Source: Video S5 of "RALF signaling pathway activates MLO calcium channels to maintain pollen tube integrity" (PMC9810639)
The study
The authors work on Arabidopsis thaliana pollen and ask how RALF peptides, their receptor kinases and the downstream receptor-like cytoplasmic kinase MARIS relate to calcium signalling in pollen grains and pollen tubes.

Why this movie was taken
MARIS R240C is a dominant mutant form of MARIS, reported earlier to be constitutively active. Here it is overexpressed from the Ubiquitin10 promoter in wild-type plants that carry the calcium sensor GCaMP6s (green, brighter when cytosolic calcium rises). Pollen was spread on the surface of agarose germination medium and imaged immediately on an inverted fluorescence microscope with a 20x objective. There is one panel, showing one grain labelled "R240C". The printed clock runs from 00:00 to 49:30, read here as min:s; with 100 frames, that is about 30 s per frame. The movie has no scale bar. Other movies in the set show wild-type and ralf4 ralf19 mutant grains.

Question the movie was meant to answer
In a pollen grain overexpressing MARIS R240C, does the calcium signal change over the germination period, and if so, when and where in the grain?

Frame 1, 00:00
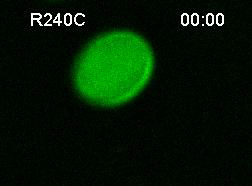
The grain is a young male gametophyte just placed on germination medium: one large vegetative cell, with the sperm cells carried inside it, enclosed by a tough wall. Normally it takes up water, restarts metabolism, polarises its cytoplasm toward one site and pushes out a tube there. Earlier work in pollen showed that secreted RALF4 and RALF19 act through the ANXUR and BUPS receptor kinases at the plasma membrane, with MARIS relaying the signal inside to keep the wall intact (PMC11591785), and that calcium entry accompanies germination and tip growth. Overexpressed R240C should keep the MARIS step switched on, so the movie asks whether, when and where that shapes the calcium signal.

At the start the grain is intact, with no bulge or tube. GCaMP6s signal fills the cytoplasm almost evenly, so no clear calcium focus marks a germination site. A brighter arc follows the periphery along one flank, with a slightly dimmer band inside it. This could be local calcium beneath the membrane, but sensor-rich cortical cytoplasm or wall autofluorescence could look the same; a similar rim and inner band in the calcium-quiet ralf4 ralf19 grain favours the last two. The oval outline says little about hydration, because the wild-type grain of the same set is just as oval and still germinates. GCaMP6s is single-wavelength, so one frame cannot show whether calcium is resting or already raised; later changes in this grain will be the test.

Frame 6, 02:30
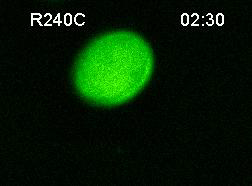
Cytosolic calcium in the grain has probably begun to rise across much of the vegetative cell, before any tube emerges. GCaMP6s brightens weakly in the interior at 01:00, falls back by 01:30, recovers slightly by 02:00 and then jumps clearly by 02:30. The early rises lift the centre of the grain by some 10 to 20% while the arc moves only a few percent, so they are probably brief, small calcium fluctuations ahead of the larger step. The outline barely changes, so swelling or a shift of the grain does not readily explain the jump.

The gain is broad and strongest in the central cytoplasm, extending toward the side near the peripheral arc, although the grain's thicker middle would exaggerate a uniform rise. The arc itself changes little and is now nearly lost against the brighter interior, which weakens the idea that it marked local calcium entry. Calcium could be entering through plasma-membrane channels or leaving internal stores; at 30 s per frame it may spread before its origin can be seen. Active MARIS may promote this, but one grain cannot show that.

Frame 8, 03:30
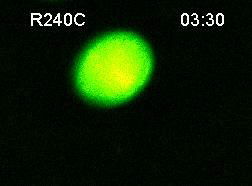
Cytosolic calcium keeps climbing throughout the vegetative cell, and its highest point moves. At 03:00 GCaMP6s is brightest beneath the flank opposite the peripheral arc. By 03:30 the whole interior is brighter still and the peak lies off-centre toward the arc side, while the first flank stays raised. The outline holds steady, and grain thickness alone would not shift the peak, so these are probably real calcium gradients.

A calcium wave crossing the cell, perhaps sustained by channel entry or store release, could produce this order. A second source switching on near the arc would look the same, since no frame catches the transit. Redistribution of sensor-rich cytoplasm could add to the asymmetry, but hardly to the cell-wide gain.

In other Arabidopsis pollen work, calcium rises at the prospective germination site before emergence. Here neither focus has persisted and no bulge has formed, so the exit site cannot yet be called. Active MARIS may be driving calcium entry, but that remains a guess.

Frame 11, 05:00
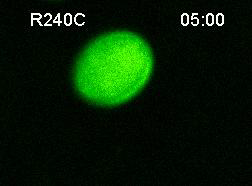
The grain's first large calcium rise ends abruptly but not completely: cytosolic calcium peaks at 04:00, then drops across the whole vegetative cell within a minute, faster than it built up. GCaMP6s dims somewhat by 04:30 and steeply by 05:00 while the outline holds, so the cell has not burst. The centre nevertheless stays about 1.7 times as bright as at the start, so the peak was transient while a moderately raised level remains. Entry or release has probably slowed while calcium pumps and exchangers clear the cytosol. Even if R240C keeps MARIS active, it does not hold calcium at the peak, though it might contribute to the residue.

At 04:00 the peak is back beneath the flank opposite the arc, so the single crossing wave I suggested is too simple; alternating sources or repeated waves undersampled at 30 s fit better. That flank is also dimmer by 05:00, with residual signal toward the arc side. The rim and its dimmer inner band reappear there as the interior fades, favouring a standing structure such as wall or cortical cytoplasm. With no lasting focus or bulge, the exit site remains unmarked.

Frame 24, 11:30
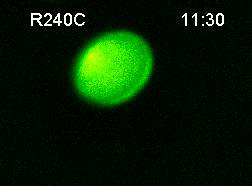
Calcium activity in the vegetative cell is narrowing from roving, cell-wide rises to one repeatedly active patch beneath the flank opposite the arc. GCaMP6s first brightens briefly near one end of the grain's long axis at 06:00, then evens out and dims by 07:00. A small focus appears beneath the opposite flank at 08:00 and has nearly faded by 09:30. It returns much more strongly at 10:30 and is still there, somewhat tighter, at 11:30, with signal grading away across the cell.

This patch lies about where calcium peaked at 03:00 and 04:00, so one part of the cortex has probably become the favoured source. Calcium channels may be concentrating or opening there, with pumps and buffers limiting spread; local store release would look similar. The arc barely changes throughout, further favouring a standing structure.

This is now the best candidate for the germination site, but the outline shows no bulge. Whether R240C promotes the focus cannot be judged without the wild-type comparison.

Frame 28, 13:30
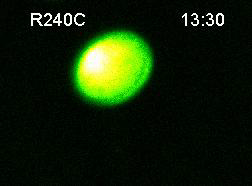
The favoured cortical patch now leads a second large calcium rise, which floods almost the whole vegetative cell. GCaMP6s at the patch weakens at 12:00 and recovers by 12:30 as a compact focus while the far side dims. At 13:00 the patch surges, and the rest of the cell has already risen with it: strongly near the patch, and by nearly half even on the arc side. By 13:30 nearly the entire interior is bright, with the focus still brightest.

The preceding focus and the steady slope away from it support one dominant source feeding the vegetative cell, unlike the shifting peaks of the first rise. Calcium channels probably open in bulk at that patch, so entry outruns pumps and buffers and calcium diffuses inward faster than 30 s frames can follow. A cell-wide opening that is merely strongest at the patch would look the same. Store release could amplify the spread, but the persistent downhill gradient needs no self-propagating wave. The display is saturated at the focus, so its true peak is hidden.

A third strong rise at the same place strengthens it as the candidate germination site, yet calcium is not confined there and the outline shows no bulge. If a tube emerges, calcium activation will have preceded visible growth.

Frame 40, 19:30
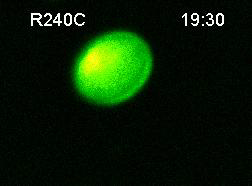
The vegetative cell stays flooded with calcium for about three minutes, then lets its second rise subside gradually while the favoured cortical patch stays active. GCaMP6s at the patch is widest at 14:00, eases by 15:30, swells again slightly at 16:00 and is still high at 16:30; throughout, nearly the whole interior is raised. It then falls by 17:30, pauses at 18:00 and falls again at 18:30. By 19:30 the arc side is dim enough for the rim and its inner band to show again, while the patch remains the brightest place.

The first rise collapsed within a minute and left no lasting focus. This slower decline with a fixed gradient suggests calcium entry at the patch is weakening rather than stopping, so pumps and exchangers regain control of the distant cytosol first. Slow local store release remains possible; bleaching alone would not confine the signal this way.

The polarity now seen is what remains as the cell-wide flood clears, not necessarily a focus built for germination. The patch is still the candidate exit site, but the wall there shows no bulge. R240C is compatible with prolonged entry, yet calcium still falls despite it.

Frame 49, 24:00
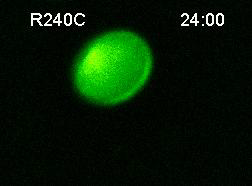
The vegetative cell keeps winding down its second calcium rise, but the favoured cortical patch does not switch off. GCaMP6s fades gradually through 21:00, roughly holds at 22:00, then falls further, and by 24:00 the interior and arc side are dim while a smaller, weaker high spot remains at the same place.

The first rise showed that this cell can clear much of its calcium within a minute, and GCaMP6s itself responds within seconds. A local excess lasting this long therefore probably needs continuing supply: weak channel entry, or slow store release, balanced by nearby pumps and buffers. Some of the apparent narrowing could simply be a fixed-shape gradient dimming, and a local concentration of sensor-rich cytoplasm could contribute to the remaining spot.

The arc stands out only because the interior darkens, again fitting a standing structure. The outline still shows no bulge, so the patch holds its position as candidate exit site while its calcium weakens, even with R240C present.

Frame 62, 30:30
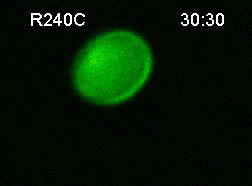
The vegetative cell is letting its calcium polarity run down, but the favoured cortical patch, which outlasted the second rise, stays weakly on. GCaMP6s there holds at 25:00, fades through 26:00, dips at 27:30, recovers at 28:00 and drops again by 28:30. By 30:30 a small high spot remains, still about 1.4 times as bright as the centre of the grain, with signal sloping away to the dim arc side.

Calcium supply at the patch has probably fallen close to what pumps and exchangers remove. The recovery at 28:00 is confined to the patch side while the arc and far side do not rise, so it may be a brief renewal of entry or local release. The steady arc argues against general dimming, though if the arc is wall autofluorescence it cannot rule out sensor bleaching. The remaining spot could be weak entry or merely sensor-rich cytoplasm.

This looks like a slowly decaying episode. The wall still shows no bulge, so the patch remains only a candidate exit site. Even with R240C present, this calcium source is not held at full strength.

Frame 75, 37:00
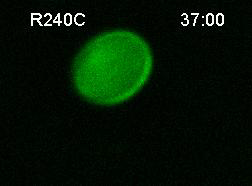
The vegetative cell's last calcium focus keeps fading but has not gone. GCaMP6s at the favoured patch holds through 31:30 and 32:30, weakens at 34:00, partly recovers by 34:30 to 35:00, and then declines. At 37:00 a faint, diffuse high spot remains, about 1.2 times as bright as the centre of the grain and 1.4 times the arc side, whereas at the start these regions were nearly equal.

A trickle of calcium entry or store release probably persists there while pumps and exchangers gain on it. The spot's weakening relative to the rest of the cytoplasm, while the grain and its arc keep their form, makes a fixed pocket of sensor-rich cytoplasm a less complete explanation, though cytoplasm could have redistributed. Part of the overall dimming may be sensor bleaching, which would not by itself flatten the gradient.

The wall still shows no bulge, so even repeated strong activation at one site has not yet led to visible germination. With R240C present the patch can still wind down; whether it can fire again is open.

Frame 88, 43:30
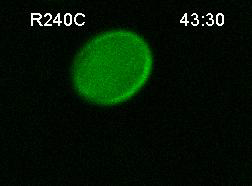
The vegetative cell finally loses its calcium polarity, through a slow fade rather than further firing. GCaMP6s at the favoured patch remains about 1.2 to 1.3 times as bright as the centre of the grain through 39:00, weakens by 40:00, is faint and variable at 41:30 and 42:30, and by 43:30 is within a few percent to a tenth of its surroundings. A slight brightening at 39:00 is shared by the whole grain, including the arc, so it is illumination flicker rather than a calcium flare.

The remaining entry or store release at the patch has probably dropped to what pumps and exchangers clear at once. The rest of the interior dims only modestly and the arc stays steady, so the spot's loss is mainly local. Some bleaching of the sensor cannot be excluded.

The wall still shows no bulge there. Any activity of R240C is not enough, at this stage, to keep this calcium source running or to produce a visible tube.

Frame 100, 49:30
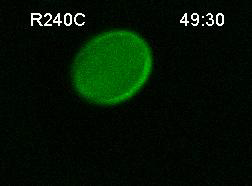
The vegetative cell stays quiet to the end of the movie. GCaMP6s remains low and nearly even, and the formerly active patch does not fire again. The interior ends about 40% dimmer than at 00:00, and the ralf4 ralf19 grain, which shows no calcium rise, dims by about as much over the same time. Sensor bleaching can therefore account for the low final level, with calcium entry and removal probably balanced near rest. The cell and its rim remain intact, so nothing suggests that the quiet follows bursting.

Calcium signalling in this R240C grain was therefore episodic: a roving, cell-wide rise in the first five minutes, then a larger one led by one cortical patch around 13:00, which flooded almost the entire grain and decayed over about half an hour. No tube emerged within 49:30, so the patch remains an untested exit site. Germination may only be delayed: in other work, ungerminated Arabidopsis grains repeat their calcium oscillation cycles until a tube emerges (PMC11136663).

Whether R240C caused the spread of these rises needs more grains of each genotype.

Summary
The pollen grain's vegetative cell sets its cytosolic calcium by balancing channel entry or store release against pumps, exchangers and buffers. Earlier work places MARIS downstream of the RALF receptors (PMC11591785); R240C should keep that step active. GCaMP6s starts nearly even at 00:00, fluctuates slightly, rises clearly by 02:30, and peaks across the cell at 04:00 as its high point shifts between flanks. It falls steeply by 05:00 but stays above its starting level.

Activity then settles beneath the flank opposite the arc. A patch appears there at 08:00, strengthens at 10:30 and surges at 13:00, and within 30 to 60 s calcium floods almost the entire grain, highest at the patch. The flood lasts to about 16:30. By 19:30 the far side has dimmed while the patch persists; it is weak by 30:30, still detectable at 39:00 and gone by about 44:00.

The cell ends quiet at 49:30, about 40% dimmer than at the start; a ralf4 ralf19 grain with no calcium rise dims as much, so bleaching can explain this. It neither bursts nor forms a tube.

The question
Yes, calcium changes in both time and place. Both large rises involve nearly the whole grain: the first with a shifting peak (02:30–05:00), the second led by one cortical patch (13:00–16:30), which outlasts the distant rise (19:30, 30:30). In the wild-type grain of the same set, calcium instead pulses at one pole from the first frame, spreads over at most about half the grain at a brightness that nearly all of the R240C grain exceeds, and a tube emerges at that pole at about 28 min. The ralf4 ralf19 grain shows no rise. So R240C goes with flooding of the grain rather than a signal confined to the exit site, although a gradient toward one patch is present.

The movie answers when and where clearly for this grain, within 30 s sampling, display saturation, an uncalibrated sensor and brightness scales that may differ between movies. It answers only partly for germination: no bulge appears by 49:30, so the patch cannot be confirmed as an exit site. One grain per genotype does not prove that R240C causes the flooding; that needs replicates.

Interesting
1. The cell returns to one patch. The flank raised at 03:00–04:00 holds the focus from 08:00 onward, so the first rise may have primed it, or channels were already there. Recurrence is clear; priming is a guess. The patch need not lie at an aperture, since Arabidopsis tubes often break through the wall elsewhere (PMC5965098). Image tagged channels or active ROP GTPase alongside calcium and an aperture stain, sampling faster.

2. Calcium drops most of the way within about a minute after the first rise but takes about half an hour after the second. Continuing local entry is probable, though slower clearance or store release is possible. I am confident in the timing, moderately in entry. Add a calcium chelator or channel blocker outside the grain at 15–20 min and use a ratiometric sensor, which would also separate bleaching from the final baseline.

3. Strong calcium fades without a tube. A flood may fail to give the positional cue that a confined signal gives, or secretion, hydration or wall loosening may fail; this grain may also simply be early, since ungerminated grains can repeat their calcium cycles (PMC11136663). The absence of a tube is clear, the reason unknown. Follow many grains for longer with secretion and wall markers, with and without R240C.

